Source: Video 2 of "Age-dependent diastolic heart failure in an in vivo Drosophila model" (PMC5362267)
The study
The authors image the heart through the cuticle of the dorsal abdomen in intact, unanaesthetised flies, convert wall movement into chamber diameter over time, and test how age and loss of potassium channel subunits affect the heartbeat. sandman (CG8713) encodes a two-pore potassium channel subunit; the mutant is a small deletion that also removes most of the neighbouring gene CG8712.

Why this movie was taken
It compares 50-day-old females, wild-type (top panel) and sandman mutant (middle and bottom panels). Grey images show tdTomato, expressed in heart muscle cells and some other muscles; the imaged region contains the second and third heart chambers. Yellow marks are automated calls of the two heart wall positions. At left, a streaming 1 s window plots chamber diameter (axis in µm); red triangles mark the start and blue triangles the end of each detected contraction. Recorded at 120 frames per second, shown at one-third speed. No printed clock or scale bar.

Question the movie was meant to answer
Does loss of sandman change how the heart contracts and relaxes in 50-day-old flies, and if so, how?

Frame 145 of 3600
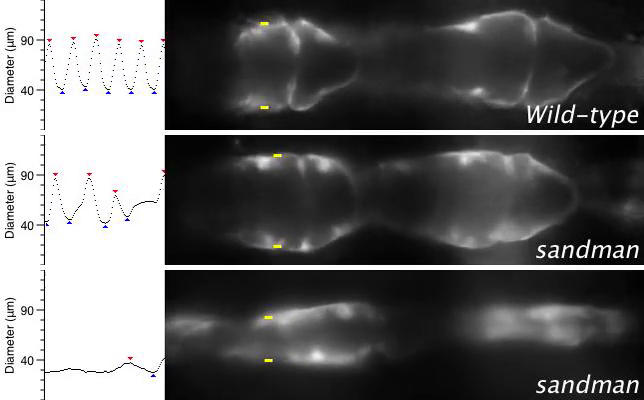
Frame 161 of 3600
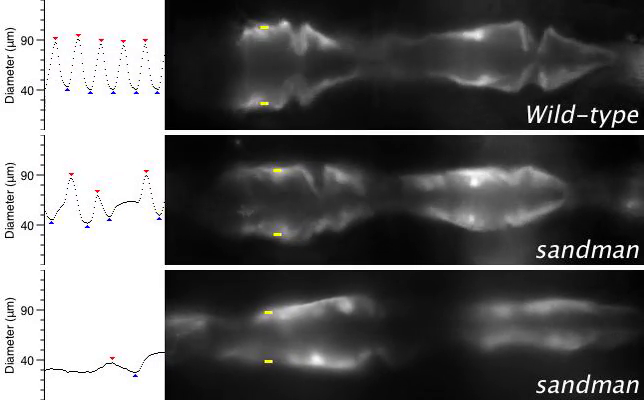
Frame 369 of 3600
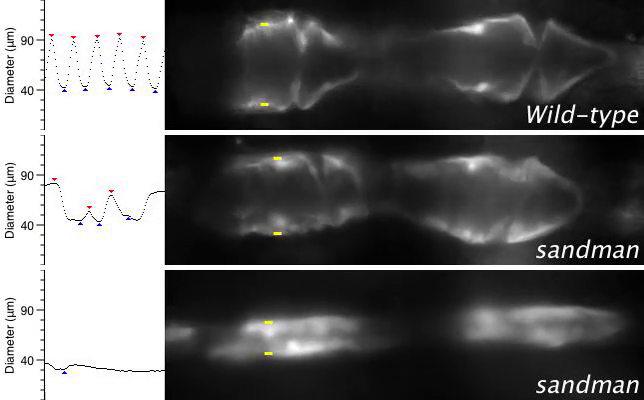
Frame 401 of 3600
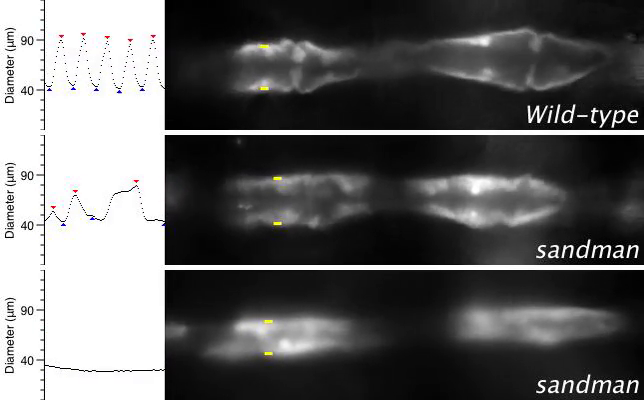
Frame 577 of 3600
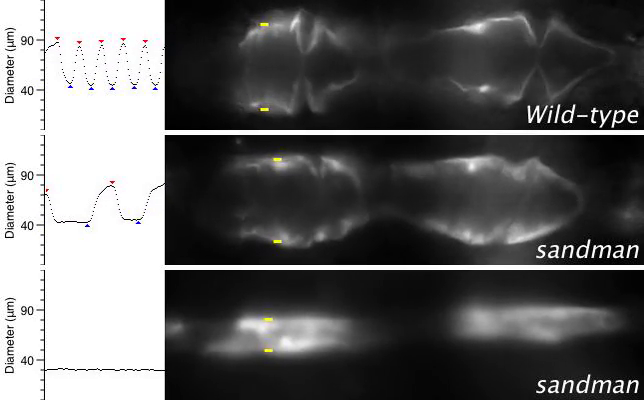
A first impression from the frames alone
At similar diameters the first mutant's heart takes two different shapes, which appear to follow wave direction. Seen: near 60-75 µm the chamber has two forms. In frames 206, 1950, 3079, 3449, 3490 and 3593 a deep oblique ostial flap hangs from one wall, the opposite wall is scalloped and the neighbour is usually already open. In frames 719, 924, 2566, 3182 and 3285 the wall is smoother, no deep flap is seen, and the junction sits shifted along the heart, closer to the measurement site. The second form falls mostly in stretches the notes call measured-chamber-first. Wild type shows paired inward flaps in both wave directions (e.g. 369, 577, 1169). Inference: the mutant may fill mainly through its ostia in one direction and along the tube from upstream in the other. The scalloping suggests a slack, underfilled wall, so some partial-opening shelves could reflect poor filling rather than residual muscle tone. This offers a mechanical reading of the direction-dependent peak width and hold time noted in the summary.

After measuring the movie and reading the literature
Mutant fly heart shape follows heartbeat direction
In one old sandman-mutant fly, the half-open heart chamber usually shows an inward valve flap in tail-to-head spells of beating and a smoother, forward-shifted wall in head-to-tail spells; the cause is untested and no second mutant could be checked.

This rests on one mutant heart. Flow, depth and muscle tone could not be tested, so the cause is open.

Fly hearts periodically reverse their beat. Here the left chamber is chamber 2, where diameter is measured, and the right is chamber 3. I scored direction only from which chamber contracts first: 33 retrograde and 30 anterograde beats, in ten alternating epochs.

The reader's two forms are real and usually follow those epochs. At matched diameters, anterograde frames show an oblique lip hanging from one wall; retrograde frames mostly do not. Flap strength separates five of five epochs from five of five, and keeps its sign in four of four diameter bins. Scalloping is weaker: one measure found nothing, and a finer one left one epoch overlapping. Clustering agrees with direction in 83 of 115 frames. Six clear exceptions, seen by eye, all fall in the first scored beat after a reversal, as if the form still followed the previous wave.

The junction shift is not specific to half-open frames. The chamber edge sits 14 µm further forward in retrograde systole too. Whole-profile registration gives 6 µm, against 2 and 1 µm in the two wild types. Part of the contrast is therefore movement of the heart, and tilt cannot be excluded.

The useful addition is the order of opening. In retrograde beats chamber 2 reached about 60 µm, then peaked once chamber 3 opened, a median of 75 ms after chamber 2 (31 of 33 beats timed). In anterograde beats the two opened almost together (27 of 30). While waiting, chamber 3 is wider than in contraction but patchy, without a clear lumen: a relaxed empty bag, uneven contraction, or another optical layer.

At one reversal the flap vanishes as both chambers swell (frames 631-637). This fits inflation from upstream, but the flap is also absent during the retrograde wait, so inflation alone is insufficient. Wild-type lips appear in both directions, which weakens an exclusive inflow switch. The reader's slackness sign, scalloping, belongs to anterograde frames, whereas the two-step shelf belongs to retrograde beats. Residual tone remains possible: the paper shows fibrillating sarcomeres in sandman.

The paper shades direction in a young wild type; I found no shape-by-direction analysis for sandman, but Figure 4 and its supplements were read only by caption. Direction-dependent inflow is published in mosquitoes. I judge this a new case of a known kind. Tracer beads and depth-resolved imaging in several mutants would decide it.

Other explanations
1. One shape displaced or tilted by longitudinal tension or abdominal posture linked to direction (about 30%). For: the shift persists in systole; a posterior muscle's position correlates with the systolic edge (r=0.74), as does the small spot (r=0.61), though the spot moves only 1-3 px; both wild types shift with the same sign (like-for-like systole 2 and 1 px vs 6 px in the mutant; diastole 5 and 2 px). Against: flap difference remains after alignment by shift, and form changes within one diastole. Alignment cannot remove tilt.
2. Residual or dyssynchronous contraction, especially of chamber 3 (about 15%). For: Figure 6D reports fibrillating sarcomeres in sandman; chamber 3 looks uneven. Against: its width in 13 retrograde shelf frames is 58-83 px (12 of 13 at 67 or above) vs median 52 in systole. Tone was not measured.
3. Different wave phases sampled at one diameter (about 4%). It does explain part of the neighbour's state, and matched means differ (64.7 vs 69.3 µm), but narrow bins keep the flap difference and the systolic shift remains.
4. Display or splicing artefact (about 1%). No identical successive sampled frames.

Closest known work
Nearest: PMC6121077 (opened by passages). In Anopheles, anterograde inflow is through ostia of abdominal segments 2-7 and retrograde inflow through thoraco-abdominal ostia. Same as the inferred filling rule; differs in species and, in passages read, has no lip shape, axial shift or half-open wait.
PMC5362267 (source, opened): direction epochs and larger retrograde peaks in wild type, Figure 1E; no shape by direction found.
PMC11925464 (opened by passages): says adult Drosophila valves permit periodic retrograde flow; cites Wasserthal 2007 and Slama 2010, which I could not open and which may describe fly ostia by direction.
PMC2944847 (only search summary): abdominal contraction aids retrograde haemolymph movement in mosquito.
Left as new, if it repeats: the description of two diastolic forms and a two-step retrograde opening in one aged sandman heart.

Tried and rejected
Against or null: coarse scalloping AUC 0.43. Dark-cleft measure weak, AUC 0.36, epoch p=0.056, and reversed above 70 µm (0.70, 0.85). Lower-wall brightness texture ran opposite to scalloping, higher in retrograde (AUC 0.77-0.97), so the retrograde wall is smoother in outline only. Clusters disagree with direction in 32 of 115 frames. Registration gave 6 px rather than 14 px. Spot and muscle tracks correlate with the shift, so body movement is not excluded. The wild-type cleft ratio gave opposite signs on the two walls, so no claim is made. Outer-width thresholding failed in wild type (r=-0.26) and was replaced; chamber-tip tracking was noisy (r=0.12). Frame and beat p-values are not independent; epoch medians are preferred, and several measures were tried without correction.

